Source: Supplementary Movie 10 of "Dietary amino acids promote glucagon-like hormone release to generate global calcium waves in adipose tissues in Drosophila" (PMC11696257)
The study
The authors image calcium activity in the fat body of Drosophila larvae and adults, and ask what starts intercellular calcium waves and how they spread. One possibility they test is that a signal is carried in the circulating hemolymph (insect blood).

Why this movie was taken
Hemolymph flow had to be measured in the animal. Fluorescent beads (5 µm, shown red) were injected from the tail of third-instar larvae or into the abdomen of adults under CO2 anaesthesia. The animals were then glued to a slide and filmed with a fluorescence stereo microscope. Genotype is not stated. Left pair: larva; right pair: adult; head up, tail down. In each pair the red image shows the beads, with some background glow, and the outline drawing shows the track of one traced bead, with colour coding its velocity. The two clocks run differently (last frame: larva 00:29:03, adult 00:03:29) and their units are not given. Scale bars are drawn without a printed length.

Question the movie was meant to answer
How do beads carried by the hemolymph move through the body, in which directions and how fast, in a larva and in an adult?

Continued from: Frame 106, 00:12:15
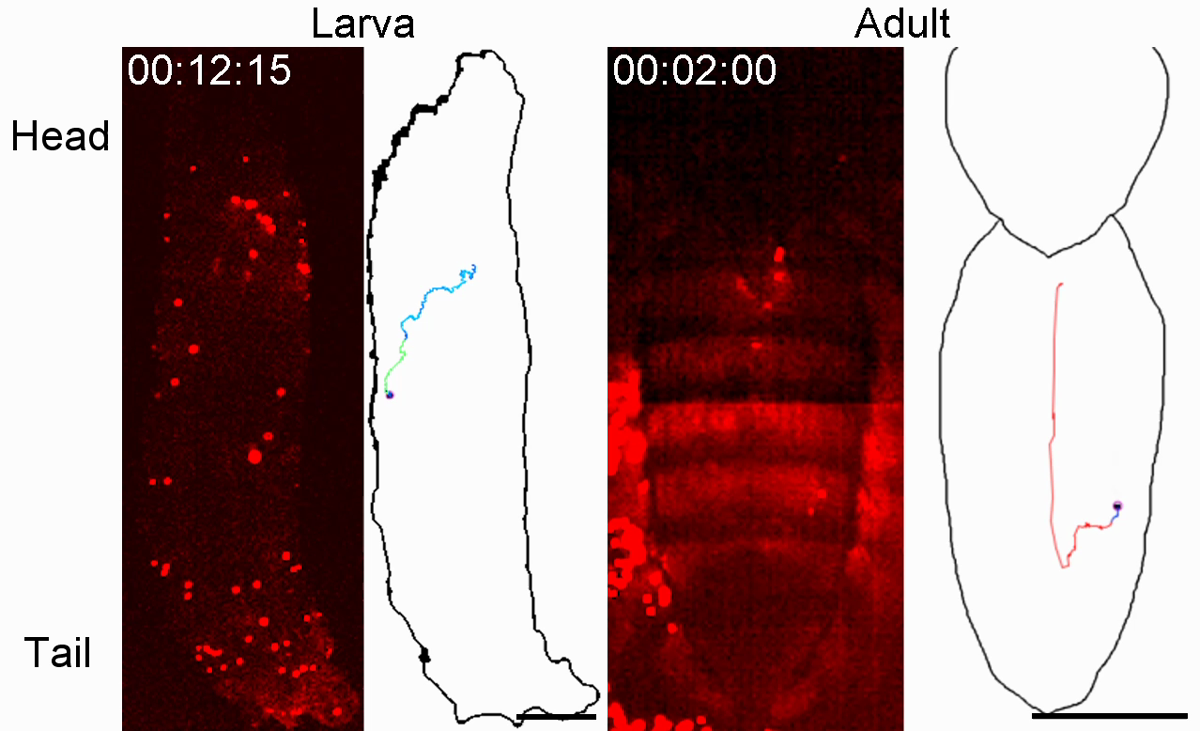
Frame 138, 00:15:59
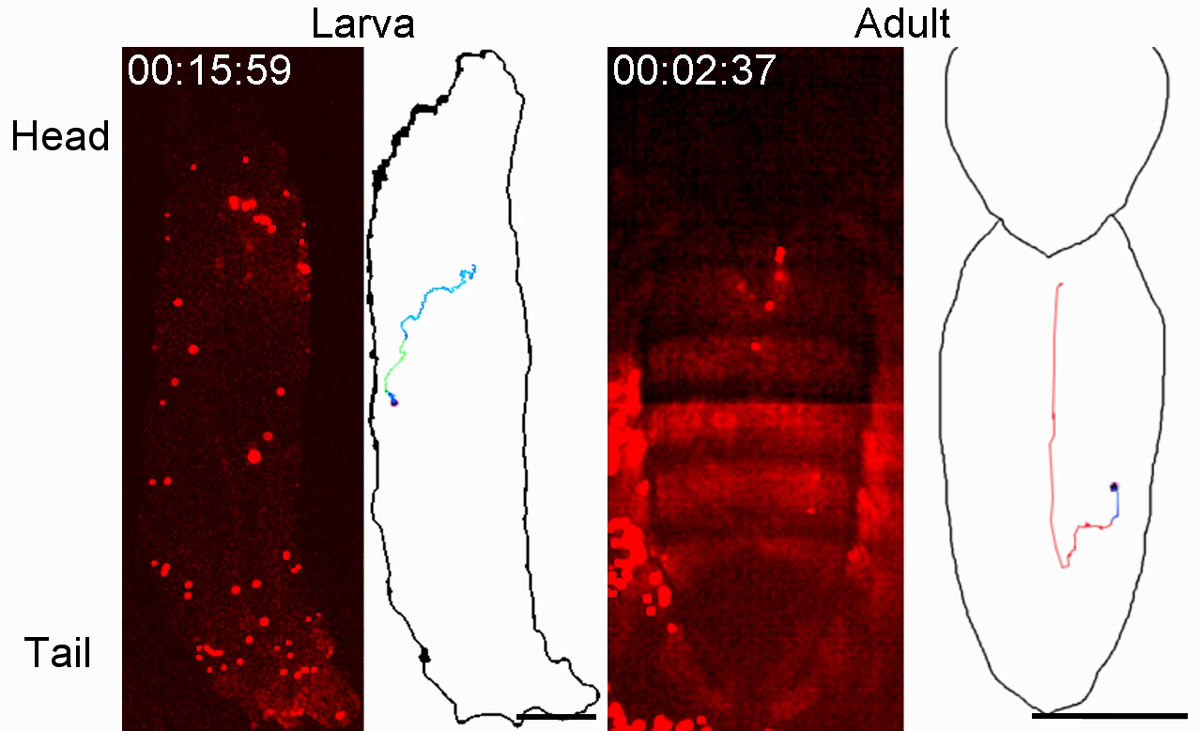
In the adult, weak hemolymph movement keeps carrying the traced bead headward, about 4% of abdominal length in 37 clock units, with a slight lean toward the midline. It creeps at nearly the same pace as before, some thirtyfold or more slower than the midline run. The fixed bead beside its route, now clearly left behind, stays put, so neither body-wall nor whole-tissue movement explains the shift. This sustained, directed drift strengthens the case for headward return flow outside the heart. Slow return of hemolymph toward more anterior ostia is one possible driver, but no beat or entry into the heart is visible. The thoracic bead brightens and fades in place, so it gives no evidence of transport.

In the larva, the traced bead's region remains almost stagnant: it creeps tailward and slightly inward by under 2% of body length in 224 units, continuing its slow phase. Most trunk and tail beads hold still. The anterior cluster, however, rocks headward and back by about 0.5% of body length, twice in this interval, while the beads nearest the head do not move. An internal organ, perhaps the gut, is probably contracting slowly and rocking the tissue that holds these beads. A bead just behind the cluster dims only in the last few frames, too briefly to count as leaving.

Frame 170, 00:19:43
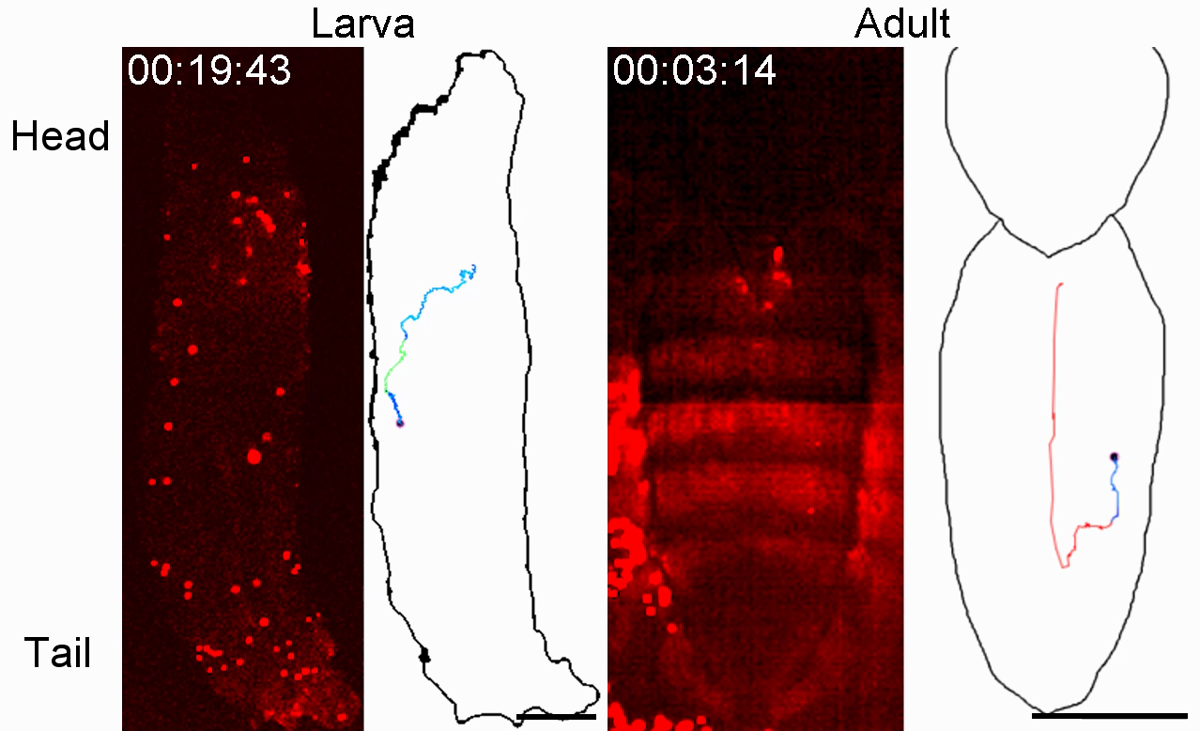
Slow hemolymph drift persists in both animals, a little faster than before. In the adult, the traced bead moves headward by about 6% of abdominal length in 37 clock units, compared with 4% previously, starting slowly and then creeping steadily with only small sideways wiggles. The fixed bead it passed again stays put, so headward return flow outside the heart remains the best reading, though its driver is still unseen. The anterior midline bead dims, brightens and is gone by the end without changing position, as a stuck bead moving in and out of focus would; no bead runs down the midline.

In the larva, the traced bead creeps tailward and inward by about 3% of body length in 224 units, past fixed neighbours. It is bright again, so sinking around the flank now looks unlikely. A faint bead near the opposite flank also seems to drift tailward by about 2–3% of body length, past a fixed one. Although it is only intermittently visible, it suggests that tailward return flow runs along both sides. The anterior cluster again rocks headward and back at intervals of about 150 units while beads nearer the head hold still, probably following slow contractions of the gut or another internal organ.

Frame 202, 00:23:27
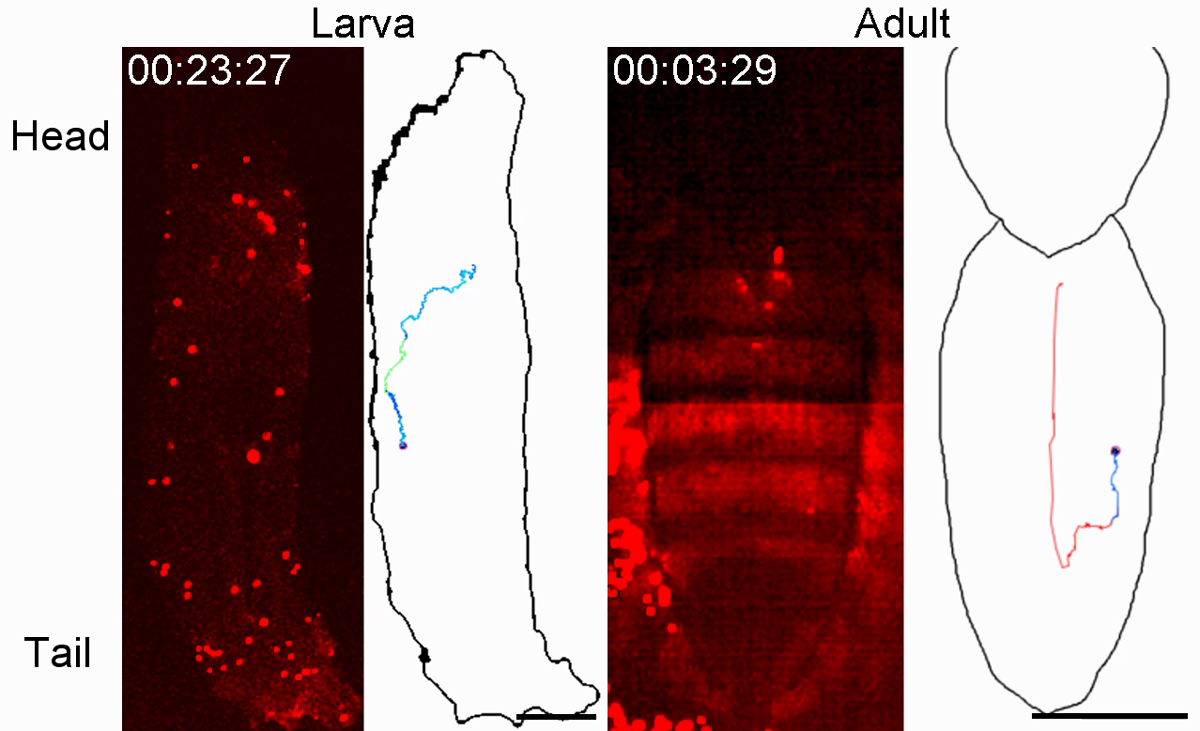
In the larva, slow hemolymph flow carries the traced bead tailward by another 3% of body length in 224 clock units, at about the same pace as before. A visible bead travels with the track and dims at the end, so it is probably going deeper or under tissue. Fixed trunk and tail neighbours again rule out body-wall shift, and the steady direction fits return flow along the periphery, although no driver is visible. The faint bead near the opposite flank also moves tailward, then nearly stops. The anterior cluster makes further small rocking movements of about 0.5% of body length while the beads nearest the head hold still, so its beads overlap and separate without being carried away. This rhythm could come from gut or another internal organ.

In the adult, headward drift slows to about 1% of abdominal length before the recording ends at 00:03:29; the stillness after that is a held frame and does not mean flow has stopped. A bead is again visible at the anterior midline, in the same place as before, so blinking in place remains more likely than transit.

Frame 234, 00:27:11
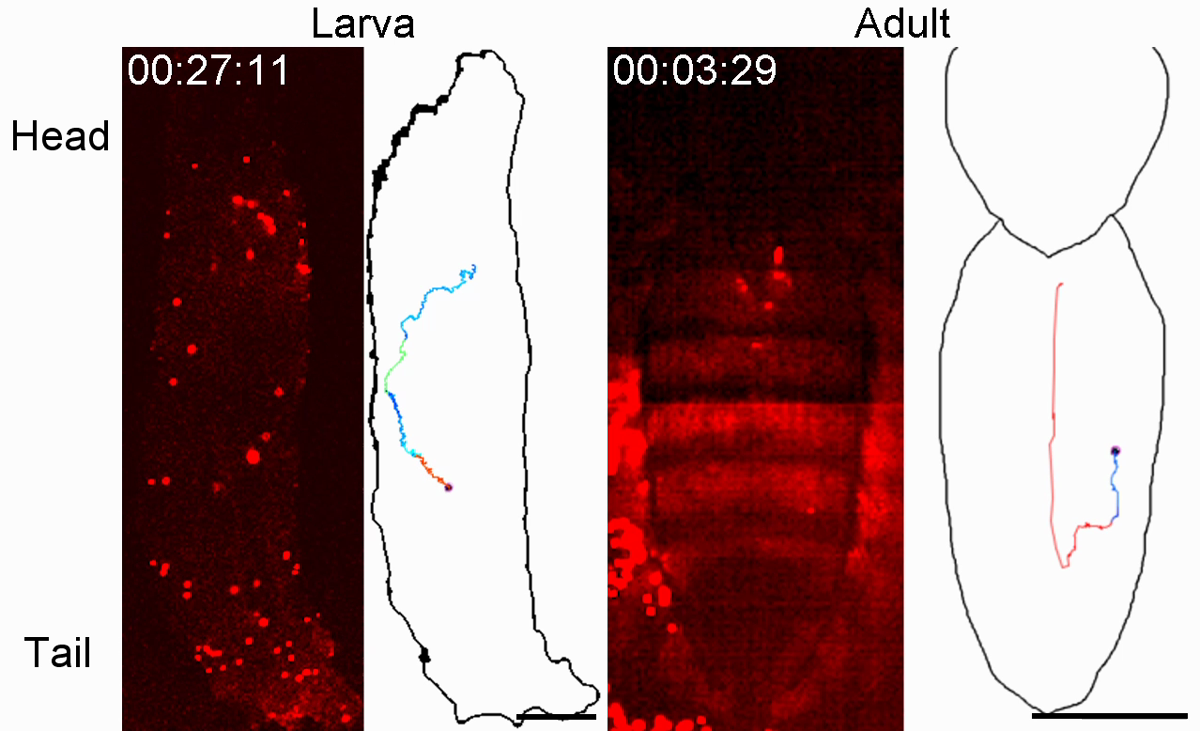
In the larva, hemolymph flow past the traced bead picks up and turns inward. The bead barely moves at first, then leaves the flank region and slides tailward and toward the midline. It covers about 9% of body length in 224 clock units, against 3% before, with nearly half of that in the last 35 units, and its velocity coding shifts to a range not used earlier in this track. Trunk beads close by and behind hold still, so fluid carries it. The bead remains visible as it travels, so my reading that it was going deeper or under tissue looks wrong.

Larval hearts are known to take in hemolymph through ostia in the posterior body. The tailward, inward run may be weak drawing toward them, but gut or muscle movement could do the same, and no entry is seen. One bead appears briefly behind the anterior cluster and vanishes, perhaps changing depth.

The adult recording has ended and adds nothing.

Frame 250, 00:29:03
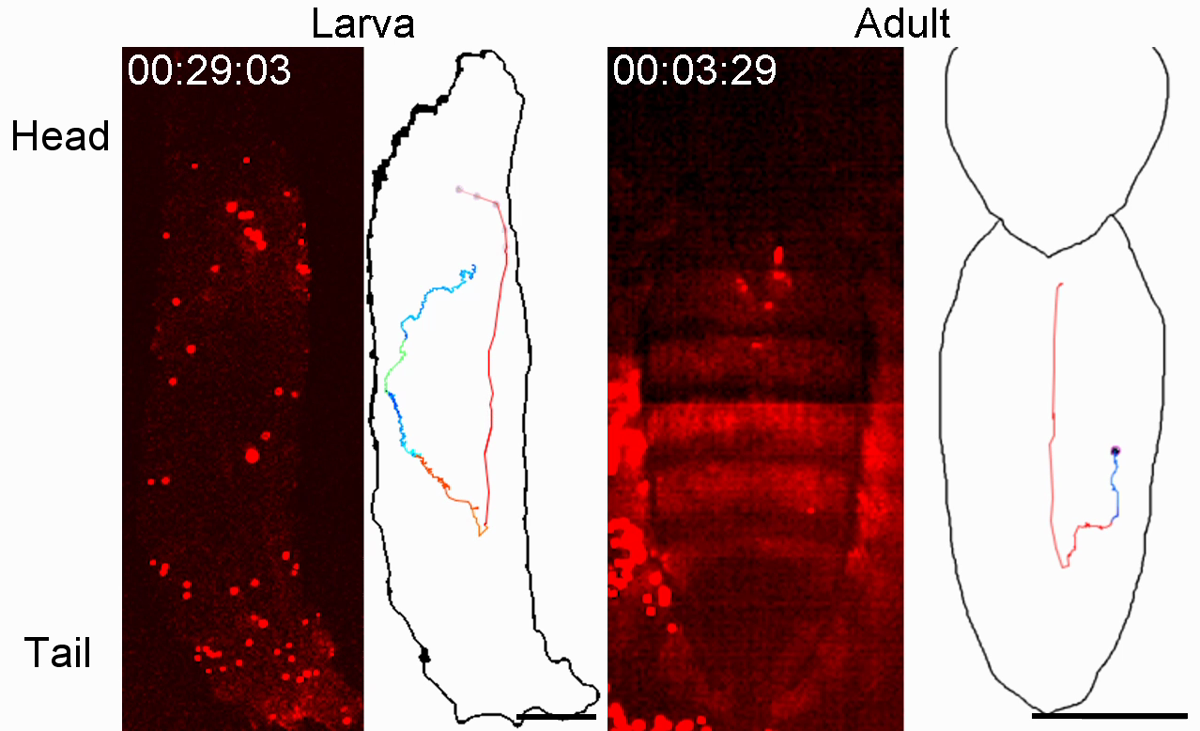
In the larva, the slow return stream hands the traced bead to a fast headward one, and the circuit nearly closes. The bead first slides tailward and inward by about 9% of body length, reverses, then runs almost straight headward for about half of body length in roughly 35 clock units, over thirty times its pace in the previous interval. The bead itself can be seen at successive points of the run, passing fixed trunk beads. Near the head, the path bends sideways and ends beside the anterior cluster, not far from where the track began.

This is nearly the same line and direction as the bead that shot headward at about 00:09, so a persistent channel is likely rather than a chance burst. The traced bead was probably drawn through a posterior ostium, pumped along the dorsal vessel and released anteriorly. This strengthens the ostial reading over gut or muscle stirring, although neither ostia nor heartbeats are visible, and the path's slightly off-centre position could mean the larva is rolled. The anterior cluster shifts tailward by about 2% of body length during the run, but it has rocked before without a bead arriving, so this is no evidence of outflow.

The larva's fast leg thus runs headward and the adult's tailward, with slow opposite drift in each; the adult recording has already ended.

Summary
Hemolymph moves in an open circuit: a fast, straight stream, probably inside the dorsal vessel, and slow return through the body cavity. In the adult, two beads, one of them traced, left the front of the abdomen together at about 00:00:07 and ran tailward along the midline for about three-fifths of its length by about 00:00:20, with a lull midway. A third bead repeated the run by about 00:00:42. The traced bead then turned off the midline, drifted toward the flank until about 00:01:42, and crept headward to the end at 00:03:29; the third also turned slowly headward.

In the larva, the order was reversed. The traced bead wandered slowly, reached the flank by 00:10:23, nearly stalled until about 00:16, then moved tailward and inward, faster after 00:23:27. Before 00:29:03 it reversed and ran headward for half of body length in about 35 clock units, ending near the anterior cluster. Another bead had made almost the same headward run from the tail at about 00:08:30–00:09:13. Fixed neighbours in both animals show that fluid, not body wall, carried the beads. The larval anterior cluster only rocked in place, roughly every 130–170 units, probably with an internal organ. No heartbeat, ostium or vessel wall was visible, so the dorsal vessel is inferred.

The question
Partly answered. Directions are clear: larval fast flow is headward, seen in two beads, with slow tailward return in the traced bead and probably one on the opposite flank (00:10:23, 00:19:43, 00:29:03); adult fast flow is tailward, seen in three beads, with slow outward and headward return (00:02:27 to 00:10:23 by the larval clock). The traced beads' fast legs are roughly thirty or more times faster than their slow ones. Absolute speeds cannot be given, because clock units, scale-bar lengths and a velocity key are missing; the adult coding also spans fast and slow legs, so I relied on displacement. Two or three runs in one animal of each stage, with CO2 used in the adult, cannot establish typical flow. No adult midline run was seen after about 00:00:42, so later pumping direction is unknown, and calcium waves were not imaged here.

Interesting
1. The fast legs run in opposite directions. This could reflect remodelling of the heart at metamorphosis, or simply one phase of the adult's reversing beat. I am confident of the directions, since each repeated, not of the cause. Filming many beads with a labelled heart, before and after CO2 recovery, would separate these.

2. The larval traced bead spent nearly all its time in the slow leg and almost stalled beside the flank. A dissolved signal might therefore linger locally and reach distant fat body in quick bursts. This is speculative; diffusion also matters, and 5 µm beads may move unlike molecules. Injected fluorescent dextran, with and without heart pacing, would test it.

3. Many beads never travelled, including most larval tail beads and much of the adult anterior abdominal group. They may be stuck to tissue or captured by hemocytes, which in adult flies gather in high numbers at the heart's anterior conical chamber (PMC6121077). Immobility is fairly certain; capture is a guess. Labelled hemocytes, hemocyte ablation or non-stick beads would test it.

